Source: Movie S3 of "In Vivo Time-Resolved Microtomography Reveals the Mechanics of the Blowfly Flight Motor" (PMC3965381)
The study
The authors use synchrotron X-ray microtomography to image the thorax of living blowflies (Calliphora vicina) in tethered flight, to learn how the small steering muscles and the thorax work during the wingbeat. Flies are fixed by the scutum, placed in a 2 m/s airstream and rotated continuously, which gives a roll stimulus; the two wings beat with different stroke amplitudes.

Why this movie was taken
It shows the outside of the thorax near the wing base as a greyscale 3D rendering; no fluorescent marker is used. Left panel: high-amplitude wing side. Right panel: low-amplitude (right) wing side, mirrored for comparison. The paper names the pleural plate and basalare sclerite in this region, but the frames shown carry no anatomical labels. Ten stages of the wingbeat are shown, starting at the beginning of the downstroke. Each stage pools radiographs from about 600 wingbeats (mean 145 Hz, about 7 ms each), so this is an averaged cycle, not one real beat. How stages map to movie frames, and whether the cycle repeats, is not stated. Voxels 3.3 µm; no clock or scale bar in the frames shown.

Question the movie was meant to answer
How do the thoracic wall and basalare sclerite move through the wingbeat, and how do the two sides compare?

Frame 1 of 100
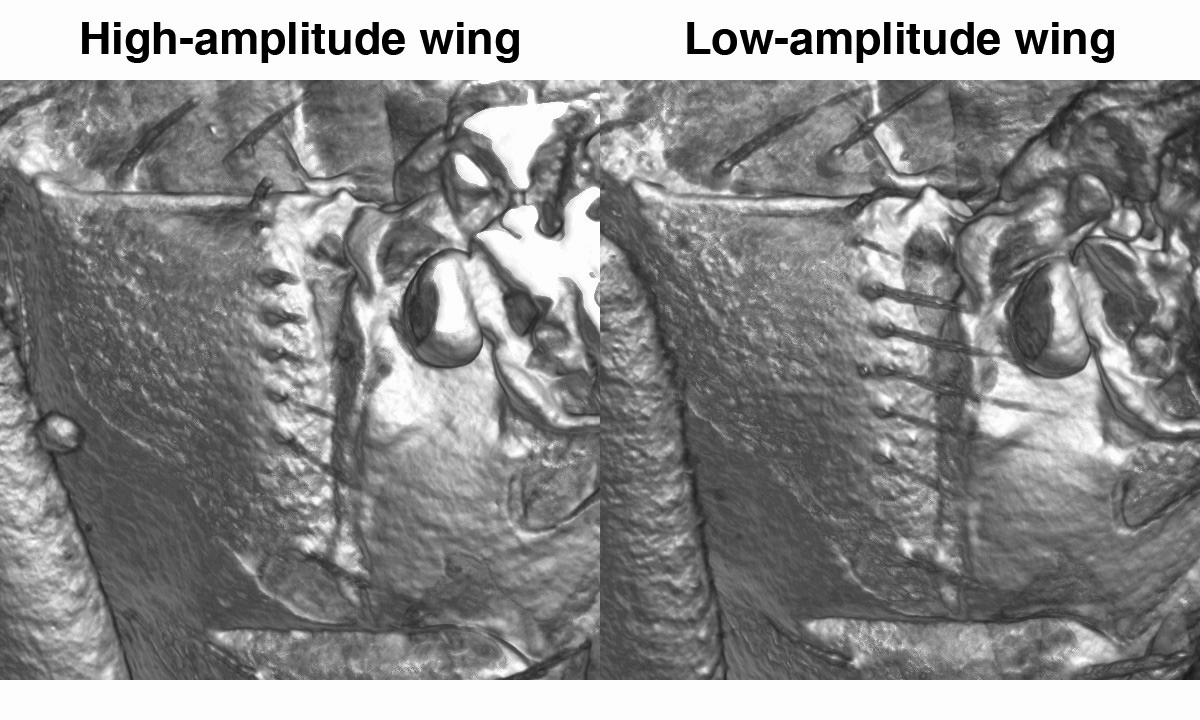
The blowfly's flight motor is a flexible cuticular box whose wall helps drive the wing hinge. In flies generally, two opposed sets of stretch-activated power muscles deform the thorax: the dorsoventral muscles raise the wings, and the dorsal longitudinal muscles lower them. Neither set is visible in this external view. Tiny steering muscles, some pulling on the basalare just in front of the wing base, adjust how that power reaches each wing. Here the roll stimulus makes the two wings beat unequally, so the fly offers a comparison of two hinge settings within one thorax.

On both sides, the stiff, bristle-edged pleural plate meets a vertical cleft, probably a compliant seam that lets the wall flex. The curved sclerite at the top of the cleft is probably the basalare. The smooth bulb behind it, under the wing base, may be the greater ampulla, a swelling typical of calyptrate flies.

If this frame is the first stage, the downstroke is beginning, with the dorsal longitudinal muscles presumably stretched and ready to shorten. The cleft and hinge sclerites already look different on the two sides, but blank patches where the high-amplitude hinge is cut off or unresolved, and differing bristles, limit comparison. One averaged pose cannot show motion; it sets the baseline.

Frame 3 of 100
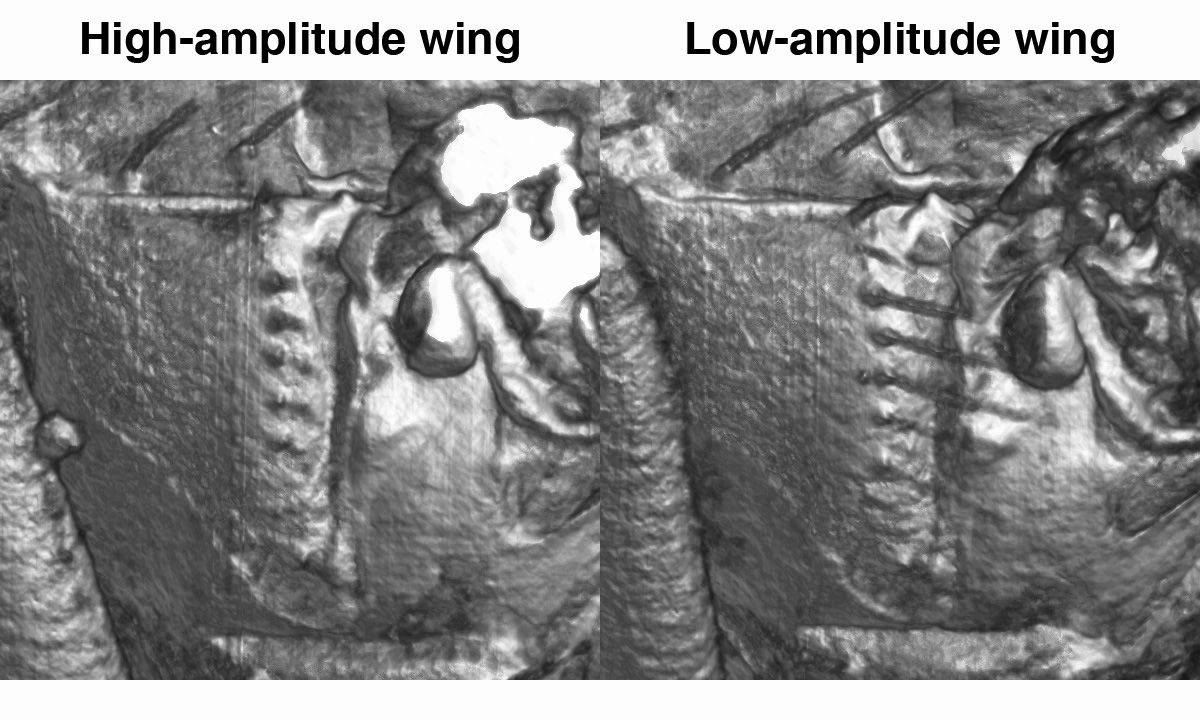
The thorax is now moving as it would early in the downstroke: after almost no change at first, the whole side wall sinks and the part behind the cleft edges forward. The bristled plate sinks about two-thirds as far as the ampulla-like bulb, so much of the descent is shared. The forward shift is not shared: the bulb, ridge and probable basalare move slightly toward the plate's bristles, which stay almost level with their starting position, and the upper cleft narrows a little. The lower edge of the scutum dips much less than the bulb, as expected near the cuticle by which the fly is held.

The likely cause is shortening of the dorsal longitudinal muscles, which compress the thorax lengthwise. Steering-muscle pull on the basalare could add to this, but a surface view cannot separate the two. The hinge sclerites also change pose, most clearly on the low-amplitude side, probably as the wing base rotates.

The bulb drops slightly further on the low-amplitude side, so a smaller stroke need not mean less wall movement. The larger blank area over the high-amplitude hinge hides its sclerites.

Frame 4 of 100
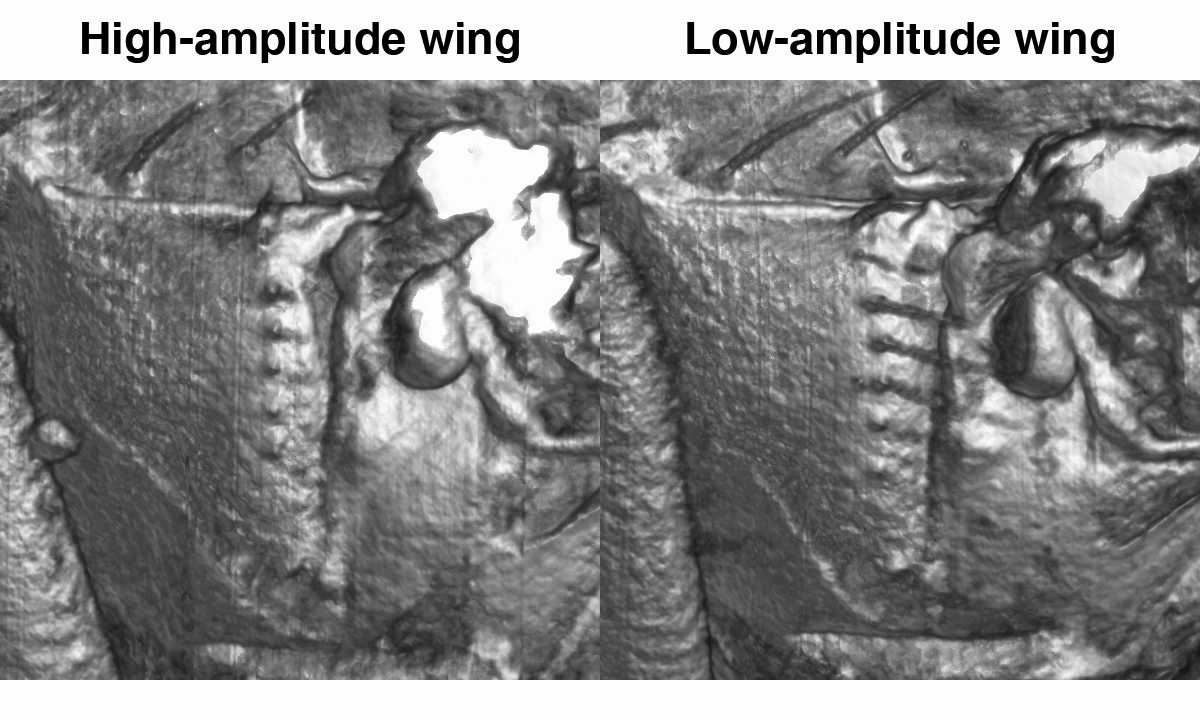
The downstroke appears to be continuing, with the wall behind the cleft still moving forward and down on both sides. The bulb and the ridge behind it sink together, carrying the probable basalare closer to the bristled plate edge, and the cleft narrows further. The plate sinks with them, and the scutal edge above it now bends down by nearly half as much as the bulb, although the scutum above that edge hardly moves. The held scutum is therefore not rigid: its margin yields as the side wall is drawn down. This fits continued shortening of the dorsal longitudinal muscles, though their contraction is not visible here.

The probable basalare looks different on the two sides. On the low-amplitude side it stands out as a rounded lobe against the plate edge; on the high-amplitude side it stays narrower, and the hollow above the bulb closes down. Wing-base rotation or different steering-muscle tension could produce this, but averaging of a fast-moving stage could also soften the outlines.

Over this interval the bulb drops about equally on both sides, so the earlier hint of greater travel on the low-amplitude side is not strengthened. A blank patch now also hides part of that side's hinge.

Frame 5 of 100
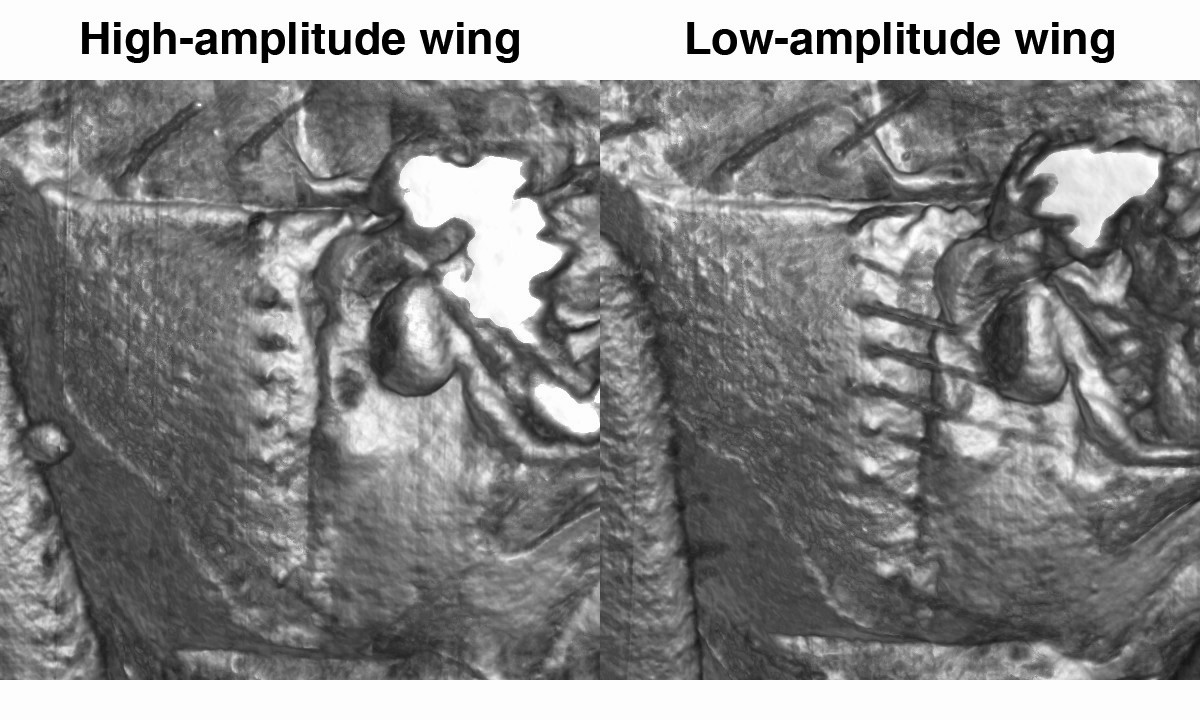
The downstroke-like deformation continues, and now the high-amplitude side moves more. Its bulb and surrounding wall swing forward about half as far again as on the low-amplitude side, while both bulbs sink more slowly than in the previous step. The bristled plate moves too. Its bristle bases sink, on the high-amplitude side about as far as the bulb, and shift forward, the lower ones more than those near the scutum. The plate therefore seems to pivot beneath the held scutum, and the strip between the bristles and the cleft narrows because the wall behind advances faster still. Dorsal longitudinal muscle shortening is the probable cause. The lower pleuron also edges forward, so the side wall as a whole is shifting against the held scutum.

Each probable basalare advances about as far as its bulb, as expected of a sclerite carried by the wall. The high-amplitude one now shows as a rounded lobe like its counterpart's, so the narrower shape noted earlier was not a lasting difference between the sides. Averaging of a moving stage, or the changing blank patches, could account for the softened outline without any difference in steering-muscle tension.

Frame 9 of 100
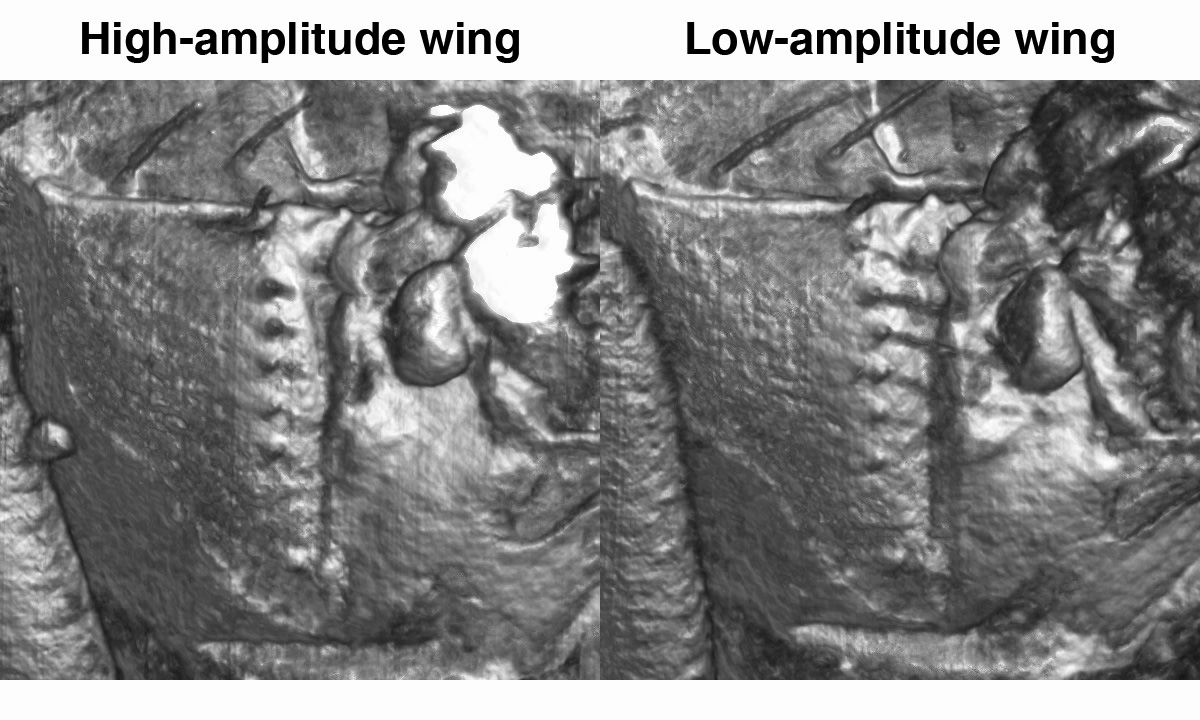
The thoracic wall reverses in this interval, as expected if the flight motor is passing from downstroke to upstroke. Both ampulla-like bulbs first move a little further forward, hold for about one step, and then start back and up by nearly the same amount. In the last step the high-amplitude bulb moves back about twice as far as the other. The cleft reopens, showing as a broad dark gap on the low-amplitude side, so the seam flexes reversibly.

The likely driver is shortening of the dorsoventral muscles, which restretches the dorsal longitudinal muscles, helped by elastic recoil of the cuticle. The hinge sclerites change pose markedly on both sides, probably as the wing base rotates upward, although the blank patches also shift.

The high-amplitude basalare retreats about as far as its bulb, the low-amplitude one somewhat less, and both rise. The wall could therefore carry most of this motion, with a small lag through compliant cuticle. The high-amplitude outline is a crisp hook during the hold and a soft lobe before and after it, so the lobe may reflect averaging of a moving stage rather than rotation of the sclerite.

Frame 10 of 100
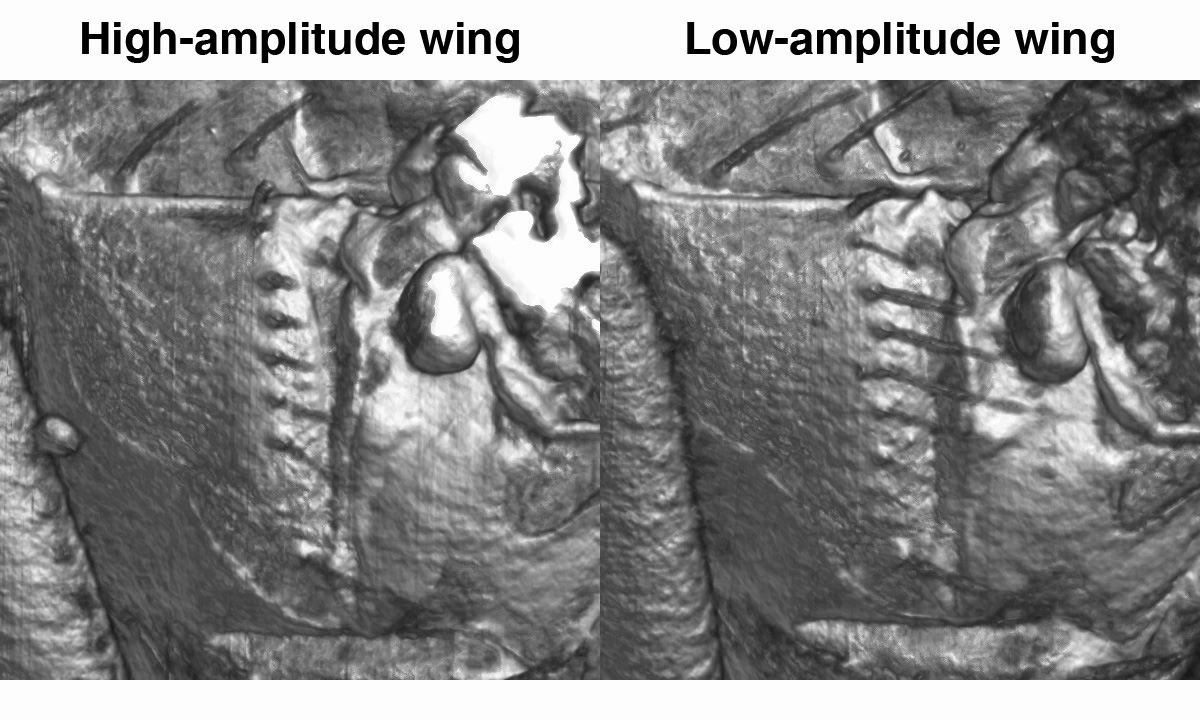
The upstroke-like recovery continues, and the high-amplitude side again moves further. Its ampulla-like bulb shifts backward and upward by somewhat more than the low-amplitude bulb, and the ridge behind it rises too. The cleft on that side opens into a broad gap and the bristled strip in front widens, reversing the earlier narrowing. The lower pleuron moves back and up on both sides, and the scutal edge also rises, less than the bulb, so the side wall and the scutal margin recover together, not just the hinge. Continued dorsoventral muscle shortening and elastic recoil probably drive this, restretching the dorsal longitudinal muscles for the next downstroke.

In this step each probable basalare moves back and up with its neighbouring wall, more on the high-amplitude side. Wall motion could account for much of it, with steering muscles perhaps modifying its pose. Its high-amplitude outline sharpens into a hook as the wall slows. The bulbs' unequal travel suggests asymmetry in the wall itself, or a difference in timing between the sides.

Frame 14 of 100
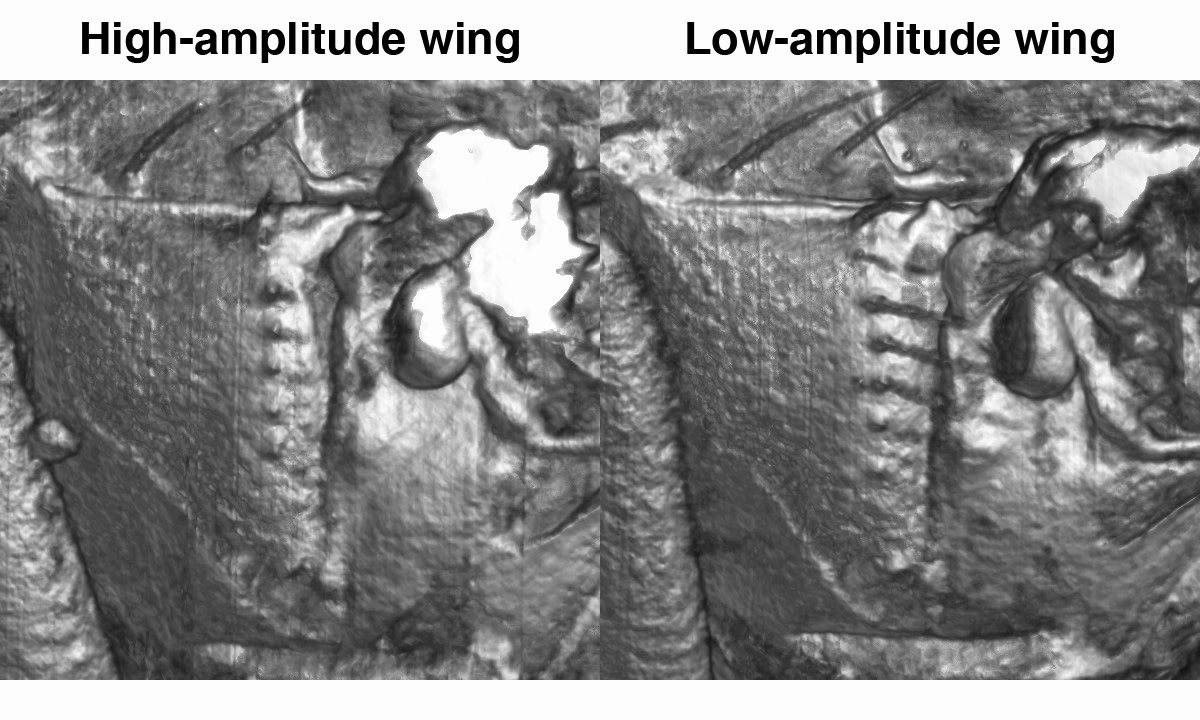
The flight motor finishes its upstroke recovery and starts a new downstroke. The bulb and ridge first rise slightly further on both sides, then stay nearly still for a step. That pause is probably the top turnaround, where the dorsal longitudinal muscles are fully stretched and stretch activation should be building their force. In the last two steps both bulbs sink and move forward, the low-amplitude cleft narrows from a broad gap to a dark line, and both basalares press toward the plate edge, each travelling roughly as far as its bulb.

The last pose is the same as that ten frames earlier: a rounded low-amplitude basalare, a narrower high-amplitude one, and blank patches over both hinges. The movie loops its ten averaged stages, so agreement does not show beat-to-beat consistency.

Both bulbs sink nearly equally and start forward in the same step. The bristled plate does not match them: it sinks further on the high-amplitude side, where it nearly keeps pace with its bulb. The asymmetry therefore involves the plate in front of the hinge as well as the cuticle behind it.

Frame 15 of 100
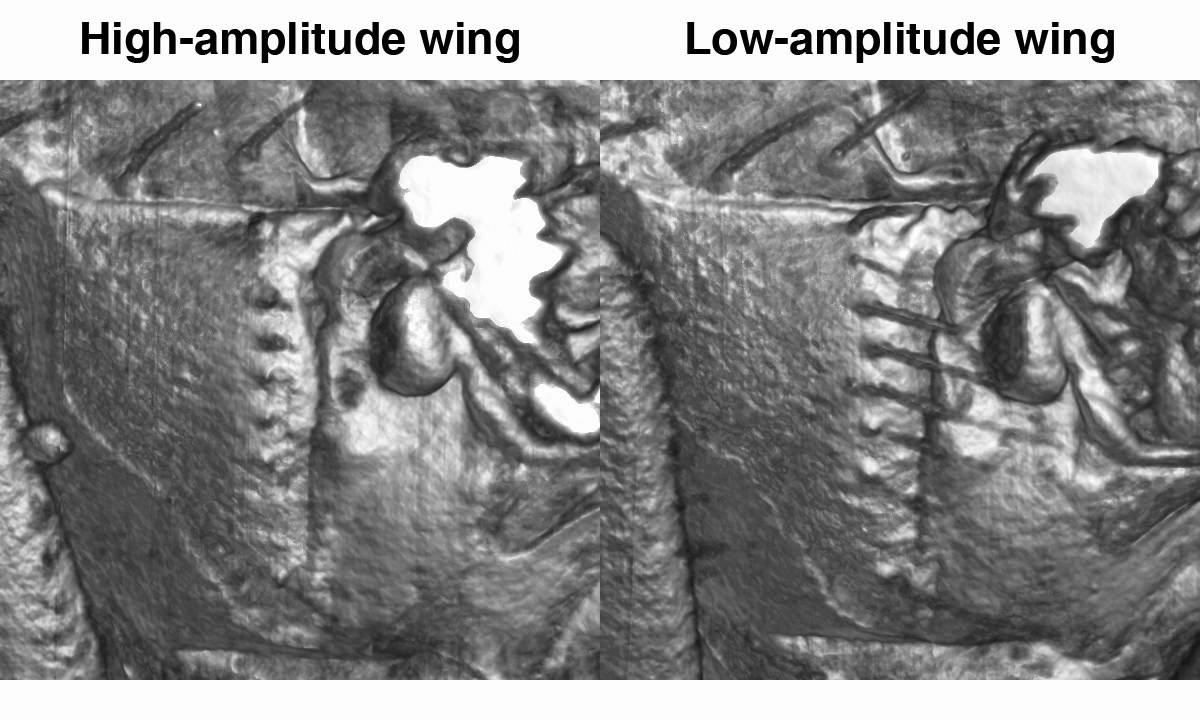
The downstroke continues, and the high-amplitude wall again makes the larger forward move. Its ampulla-like bulb swings forward about half as far again as the low-amplitude bulb, while both sink a little further. The cleft moves with it, the bristled strip narrows, and the lower pleuron edges forward on both sides beneath the held scutum, whose lower edge is drawn down with the wall, as continued dorsal longitudinal shortening would produce.

The probable basalare on the high-amplitude side becomes a rounded lobe again and advances about as far as the bulb, so the moving wall could carry it. The low-amplitude one also keeps close to its wall. In flies generally, the b1 and b2 muscles pull the basalare forward and b3 pulls it back (PMC3965378). A difference in their tension may bias the two hinges here, but this surface view cannot show it.

Both bulbs began moving forward together, so this larger step on the high-amplitude side points to a difference in travel rather than a delay. It is the same averaged stage as ten frames earlier, so it is not independent confirmation.

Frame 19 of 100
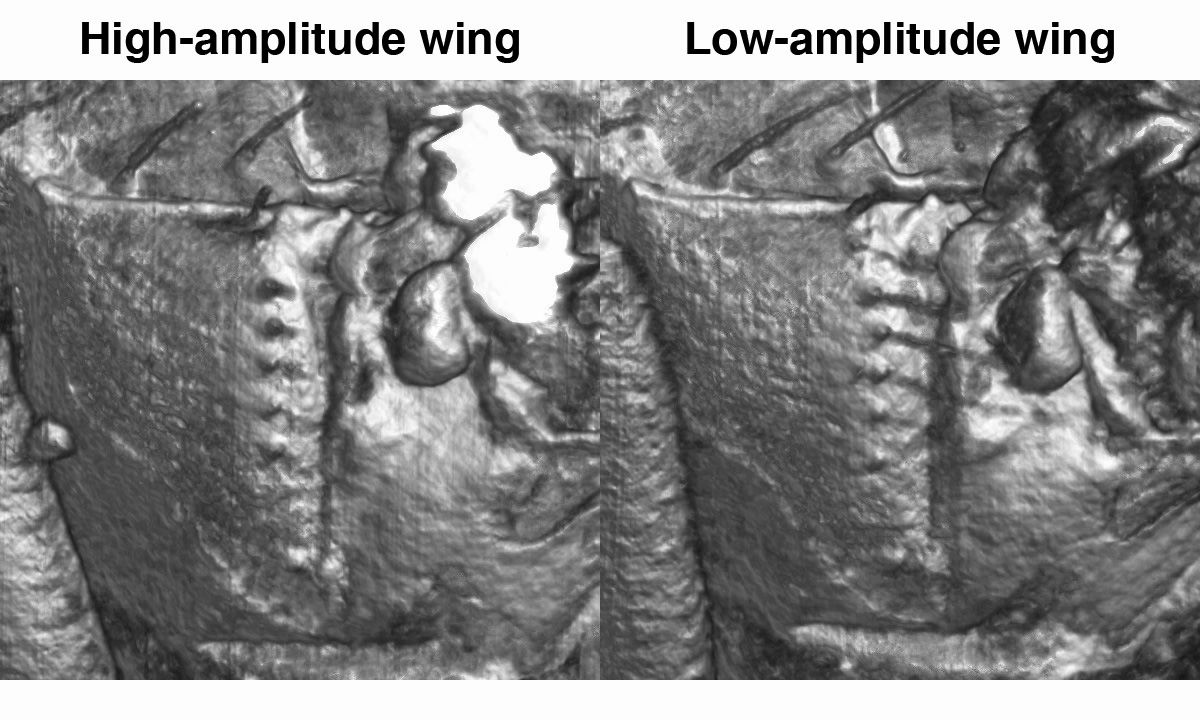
The flight motor turns around again, from downstroke-like compression to upstroke-like recovery. Both bulbs move slightly further forward, the high-amplitude one a little more, hold for about one step, then move back and up. They start back together and by similar amounts; only in the last step does the high-amplitude bulb pull clearly ahead. During the hold the dorsoventral muscles are probably near full stretch, their delayed activation building force; in flies, contraction of one power-muscle set triggers delayed contraction of the other (PMC8629423). With cuticular recoil, they would then reverse the wall. If ten frames span one 7 ms beat, the hold lasts roughly 0.7 ms.

The two sides stop and restart within the same steps, so the asymmetry here is mainly one of travel. The high-amplitude basalare retreats about as far as its bulb, and the other somewhat less than its bulb, so wall motion explains most of their movement, with a small lag possible on the low-amplitude side.

This is the earlier reversal replayed. The wing itself is not seen, so the turnarounds named here are the wall's and may lag the wing's.

